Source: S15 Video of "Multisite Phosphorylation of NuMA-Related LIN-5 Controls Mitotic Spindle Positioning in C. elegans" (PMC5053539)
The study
The authors alter phosphorylated residues of LIN-5 (related to mammalian NuMA) by genome editing and test what they do in spindle positioning, chromosome segregation and the localisation of the motor dynein in worm embryos.

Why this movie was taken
It is the LIN-5-depleted condition, for comparison with embryos carrying wild-type or altered LIN-5. A mcherry::dhc-1; gfp::tubulin; egfp::lin-5 embryo, in which LIN-5 carries an eGFP tag, comes from a mother injected with double-stranded RNA against egfp to remove LIN-5. Single merged panel: GFP::tubulin (magenta) shows the microtubules of the meiotic spindle; mCherry::DHC-1 (gray) shows the dynein heavy chain. Live wide-field imaging, 100x lens, 20°C; a Gaussian-blurred copy was subtracted from the images. Anterior is to the left. 33 frames, 10 s apart, about 5 min in all; no clock or scale bar in the frames.

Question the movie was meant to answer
In an embryo depleted of LIN-5, where is dynein relative to the meiotic spindle over time, and do the spindle's shape, position and orientation change?

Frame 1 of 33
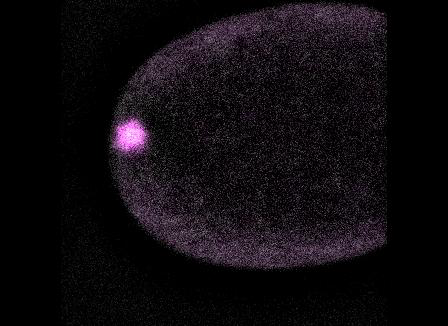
This newly fertilised worm egg is completing female meiosis with a small spindle that has no centrosomes, parked at the anterior cortex, where surplus chromosomes are normally discarded into polar bodies. From other work, kinesin-1 helps bring the spindle to the cortex. Then, as the anaphase-promoting complex is activated, the spindle shortens, dynein is recruited to its poles and it rotates until one pole faces the cortex (PMC13692239). LIN-5 targets dynein to those poles for the turn, downstream of ASPM-1 (PMC8963883). Removing LIN-5 therefore tests whether dynein can still reach the spindle and turn it.

At this moment the spindle is already at the cortex, so cortical delivery has succeeded despite the depletion. GFP::tubulin forms one compact body, nearly as broad as it is long. The tubulin-only version of this movie shows rounded, microtubule-poor gaps inside it. In other work, worm spindles seen end-on show such gaps as the channels that hold the chromosomes (PMC4481507, in anaphase), so this spindle is probably viewed partly from one pole, although it has no chromosome marker. Whether this is meiosis I or II is open.

Dynein is already on the spindle: DHC-1 is clearly brighter over the microtubules than in the cytoplasm beside them, filling the spindle without caps. Some dynein therefore binds even though LIN-5 was targeted.

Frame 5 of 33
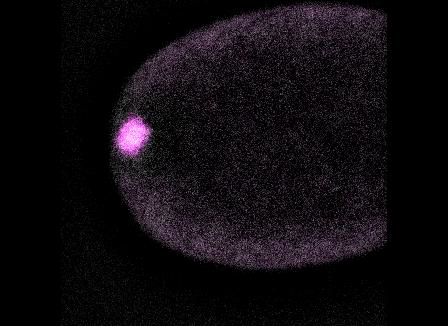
The spindle stays anchored at the anterior cortex and is probably still adding microtubules. Over these 40 s its total GFP::tubulin signal rises by about three fifths while the tubulin in the cytoplasm stays level. A spindle drifting into focus could contribute, but its microtubule bundles look equally crisp throughout. An assembling spindle is therefore more likely than one already shortening.

Its outline goes from nearly equal-sided to a blunt oval, with most of the change in the last two frames. The long axis lies obliquely, closer to parallel with the neighbouring membrane than perpendicular to it. The spindle may have rolled so that an axis first seen partly end-on now lies nearer the focal plane, or it may have grown longer. The chromosome-sized gaps in the tubulin persist, so it is probably still tilted to the view and the poles cannot be assigned.

DHC-1 stays enriched over the whole spindle and rises slightly, with no cap at either end. Dynein binding to the spindle thus continues without LIN-5, perhaps along the microtubules or at kinetochores, where other work also finds it (PMC8963883).

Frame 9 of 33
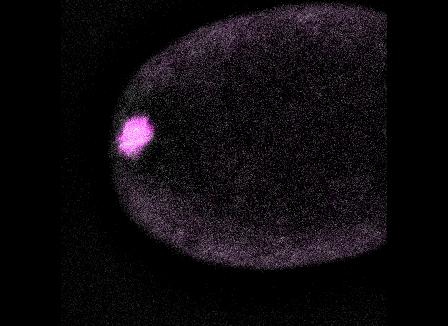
The spindle stays tethered to the anterior cortex and keeps growing, but makes no sustained turn over these 40 s. Its tubulin signal rises by about a further third. Its blunt oval outline becomes rounder midway, then lengthens along much the same oblique axis, ending a little longer than before. The anchored spindle may be rocking or rolling in and out of the focal plane while its microtubule array enlarges.

By the end it is a little less regular, with a shallow notch on its cortex-facing side and a broader end toward the cytoplasm. The notch probably marks a gap between microtubule bundles in a growing spindle; a single frame cannot establish anaphase.

DHC-1 becomes brighter over the spindle, by roughly a quarter relative to the adjacent cytoplasm, and spreads across the body with no cap at either end. Dynein therefore accumulates on the spindle as microtubules do, despite LIN-5 depletion. The spindle has shown no lasting shortening, so it may be at a stage before rotation normally begins.

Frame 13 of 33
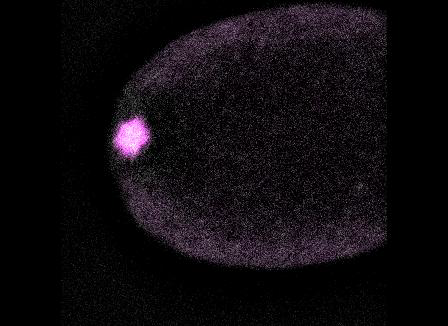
The spindle stays docked at the anterior cortex and becomes rounder, without a resolved turn of one pole toward the membrane. Its blunt oval loses much of its oblique elongation by about 20 s and then stays nearly equal-sided, with a slightly angular outline. It is broader rather than smaller: its area hardly changes and its tubulin signal still creeps up. Rolling toward an end-on view therefore explains the change better than the shortening that follows activation of the anaphase-promoting complex. The cortex-facing notch disappears, so it was probably not the start of an anaphase split.

DHC-1 holds the level it has reached, still clearly brighter over the spindle than in the nearby cytoplasm and strongest toward the body of the spindle rather than its ends. Dynein is thus on the spindle but not sorted to poles. Without shortening, polar dynein would not necessarily be expected yet even with LIN-5 present.

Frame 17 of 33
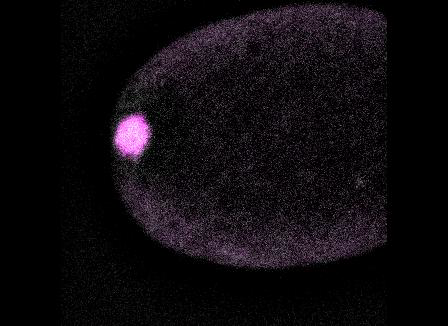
The spindle stays docked at the anterior cortex and reaches its greatest size so far, without a lasting turn. Its angular, nearly equal-sided body becomes a blunt oblique oval within 10 to 20 s, then a smoother, fuller oval about a tenth larger in outline, and its tubulin signal rises by about a fifth. The array is thus probably still gaining microtubules, although a roll that brings more of its length into the focal plane would add to the effect. The longer axis ends roughly parallel to the adjacent membrane, and the microtubule mass remains undivided.

Cortical attachment persists without rotation. That fits LIN-5 loss, but a metaphase spindle that has not begun to shorten would look the same.

DHC-1 over the spindle climbs to its strongest level so far at about 150 s and then dips slightly, spread through the body with no polar caps. LIN-5 depletion has therefore not stopped dynein from loading onto the spindle. The darker cytoplasm beside it is not good evidence for local depletion, because background subtraction darkens the surroundings of so bright an object.

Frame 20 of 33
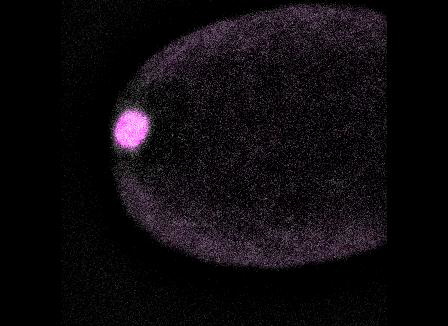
The spindle remains attached to the anterior cortex but now slides a short way along it, by a small fraction of its own length, mostly in the last 20 s while the egg's outline stays in place. Its attachment therefore holds it close to the membrane without fixing it to one spot. Cytoplasmic flow or shifting cortical contacts could move it this way; the frames do not show which.

Its growth has stopped: the tubulin signal levels off and the spindle becomes slightly shorter and rounder, keeping its oblique axis and staying undivided. This is within its earlier shape changes, so it establishes neither APC-driven shortening nor rotation.

Dynein begins to leave. DHC-1 over the spindle falls by nearly a fifth relative to the adjacent cytoplasm, while the cytoplasmic signal barely changes, so general bleaching is not the main cause. Dynein falls first through the centre of the spindle, making it patchier, but it does not build up at either end. A small drop in one interval could still reverse.

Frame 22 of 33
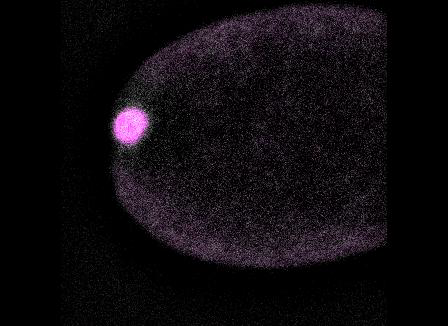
The spindle stays tethered to the anterior cortex while shifting along it again, by more than a tenth of its length. Nearly all of this movement comes in the last 10 s and the egg outline barely moves, so the spindle is still mobile along the membrane. Cytoplasmic flow or changing cortical contacts could carry it, and movement of the whole spindle is not rotation.

The spindle is angular midway, then becomes smoother and nearly round. Together with the previous interval this could be the start of shortening along the pole-to-pole axis, but earlier rounding reversed, so it needs to persist. The microtubule mass remains undivided and its tubulin has dimmed only slightly.

Dynein is leaving the spindle ahead of the microtubules. DHC-1 over it falls by about a further quarter relative to the adjacent cytoplasm, to little more than half its peak, and the losses are greatest in the centre. A streak across the spindle at the midpoint is brief, and neither end gains dynein. The faint fringe around the spindle is probably produced by the background subtraction, so it does not show dynein gathering outside it.

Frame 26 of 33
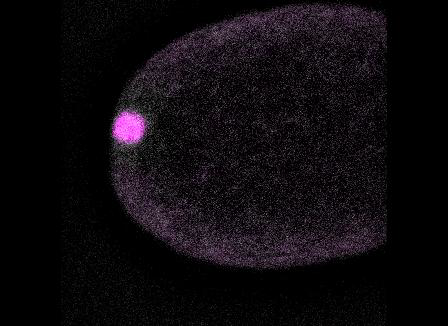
The spindle stays docked at the anterior cortex and is now probably shortening as it loses dynein. Over these 40 s its oblique long axis contracts by more than a tenth while its outline narrows only slightly, leaving a compact, nearly round body. Its total tubulin signal falls by nearly a third. Unlike the earlier reversible roundings, this continues the previous trend. APC-driven shortening would explain it and, in other work, does not require dynein-driven rotation. Rolling toward an end-on view could contribute, but would not by itself remove tubulin signal.

DHC-1 over the spindle drops by well over half, to about a fifth of its peak, while the cytoplasm nearby dims by only a few percent. This is a real loss of dynein from the spindle, not bleaching, and it is steeper than the loss of tubulin. No caps form at any edge.

In this study's wild-type embryo, dynein instead gathers into two bright polar caps as the spindle shortens, and the pair then swings toward the cortex. The depleted spindle therefore shortens without that transfer of dynein to its poles. It is too round for the poles to be assigned, but no turn is seen.

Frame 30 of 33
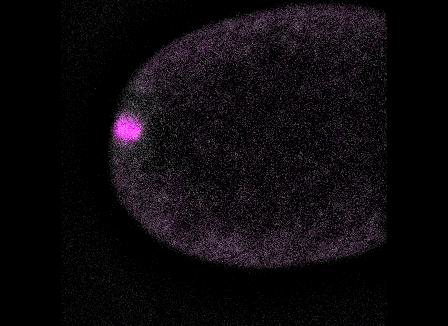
The spindle stays docked at the anterior cortex and loses microtubules quickly. Over these 40 s its total tubulin signal falls by about half. The bright core narrows by about a quarter along the cortex but only by about a tenth in depth, so the nearly round body becomes a short bar pointing into the cytoplasm. This persistence strengthens the case for anaphase, and rolling alone would not remove so much tubulin.

From about 20 s, dim tubulin shoulders flank the brighter core on the two sides along the cortex. In other work, microtubule density in worm meiotic spindles shifts in anaphase from the poles to the midzone between the chromosomes (PMC8225387). If that is happening here, the spindle axis lies roughly parallel to the membrane, so it has not rotated. No chromosome marker confirms this, and focal drift could blur the edges.

DHC-1 over the spindle sinks to the level of the adjacent cytoplasm by about 20 to 30 s, with nothing left to gather at either flank. Dynein has therefore come off the spindle while much of the microtubule array still stands, without passing through a polar stage.

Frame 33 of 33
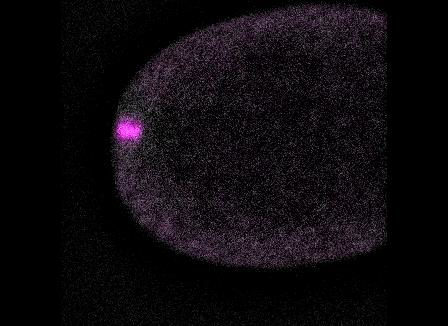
The spindle probably continues its anaphase-like remodelling without a dynein-driven turn. Over these 30 s it loses about another third of its tubulin signal. Its outline contracts by about a fifth along the cortex and by less than a tenth in depth, leaving a short bar pointing into the cytoplasm, with dim shoulders on its two cortical flanks.

That bar could be mistaken for a rotated spindle, but no end swings toward the membrane and the depth does not grow. A spindle lying along the cortex, now wider than long as microtubules persist mainly in its midzone, fits better. The nearly round earlier shape and the lack of pole and chromosome markers keep rotation and exact stage from being settled.

DHC-1 over the bar is no brighter than in the cytoplasm beside it, with no caps on the flanks or the bar's ends. Across the movie, dynein loads onto the spindle without LIN-5, then leaves as the spindle shortens, never collecting at its poles. The wild-type embryo of this study does collect it there and turns. LIN-5 thus appears to be needed to concentrate dynein at the poles for rotation, rather than for dynein to bind the spindle at all, though some LIN-5 may have escaped the RNAi.

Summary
In the worm egg, a spindle without centrosomes separates meiotic chromosomes beside the cortex so that the surplus can enter polar bodies. In other work, LIN-5 at the poles recruits dynein, which turns the shortening spindle until one pole faces the membrane (PMC8963883, PMC13692239).

Here, after LIN-5 RNAi, the spindle is already docked at the anterior cortex at 0 s and stays there. Until about 170 s its tubulin signal grows nearly threefold, while its outline alternates between nearly round and a blunt, oblique oval, probably because a tilted spindle rolls. DHC-1 fills the spindle throughout this phase and peaks at about 150 s. At about 170–210 s the spindle slides slightly along the membrane and dynein begins to leave. From about 210 s the spindle shrinks and loses most of its tubulin, and dynein falls to the cytoplasmic level by about 280 s. By 320 s a short bar of tubulin points into the cytoplasm, with dim shoulders along the cortex. This fits anaphase in a spindle lying along the membrane. DHC-1 never forms polar caps.

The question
The movie answers most of it. Dynein is on the spindle, spread through it without caps, from the start (frames 1–17), then declines (frames 18–27) and is indistinguishable from the cytoplasm at the end (frames 29–33). The cytoplasmic signal falls only slightly, so bleaching does not explain this. In the wild-type embryo of the same study, dynein instead moves into two bright polar caps as the spindle shortens, and the axis then turns toward the cortex. LIN-5 therefore seems to be needed for polar concentration, not for all spindle binding. Position is clear: the spindle stays at the anterior cortex and slides only slightly (frames 17–22). Shape changes clearly, from reversible rounding with growth (frames 1–17) to a small round body (frame 26) and a short bar (frame 33). Orientation is less certain. No turn of a pole toward the cortex is seen, but the poles cannot be assigned and the final bar could hide a rotation. Tubulin and LIN-5 share the GFP signal, so depletion cannot be checked here.

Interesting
Dynein leaves before most of the microtubules: at about 210 s it is down to little more than half its peak while tubulin has fallen by only about a tenth. Confidence in the order is high. A LIN-5-independent pool, on kinetochores or microtubules, may be released near anaphase onset. A chromosome marker and an APC block would show whether release follows the cell cycle.

Chromosome-sized gaps in the tubulin during the first two minutes suggest that the spindle is viewed partly from one pole, as in end-on views from other work (PMC4481507). Confidence is moderate. If so, some of its apparent shortness compared with the wild-type spindle is viewpoint. Three-dimensional imaging with pole and chromosome markers would test this and reveal whether the final bar is turned.

The docked spindle slides along the cortex just before it shrinks. Attachment may be movable, or the whole cortex may flow. The movement is moderately certain and its cause is unknown. Tracking yolk granules and a cortical marker would separate these.

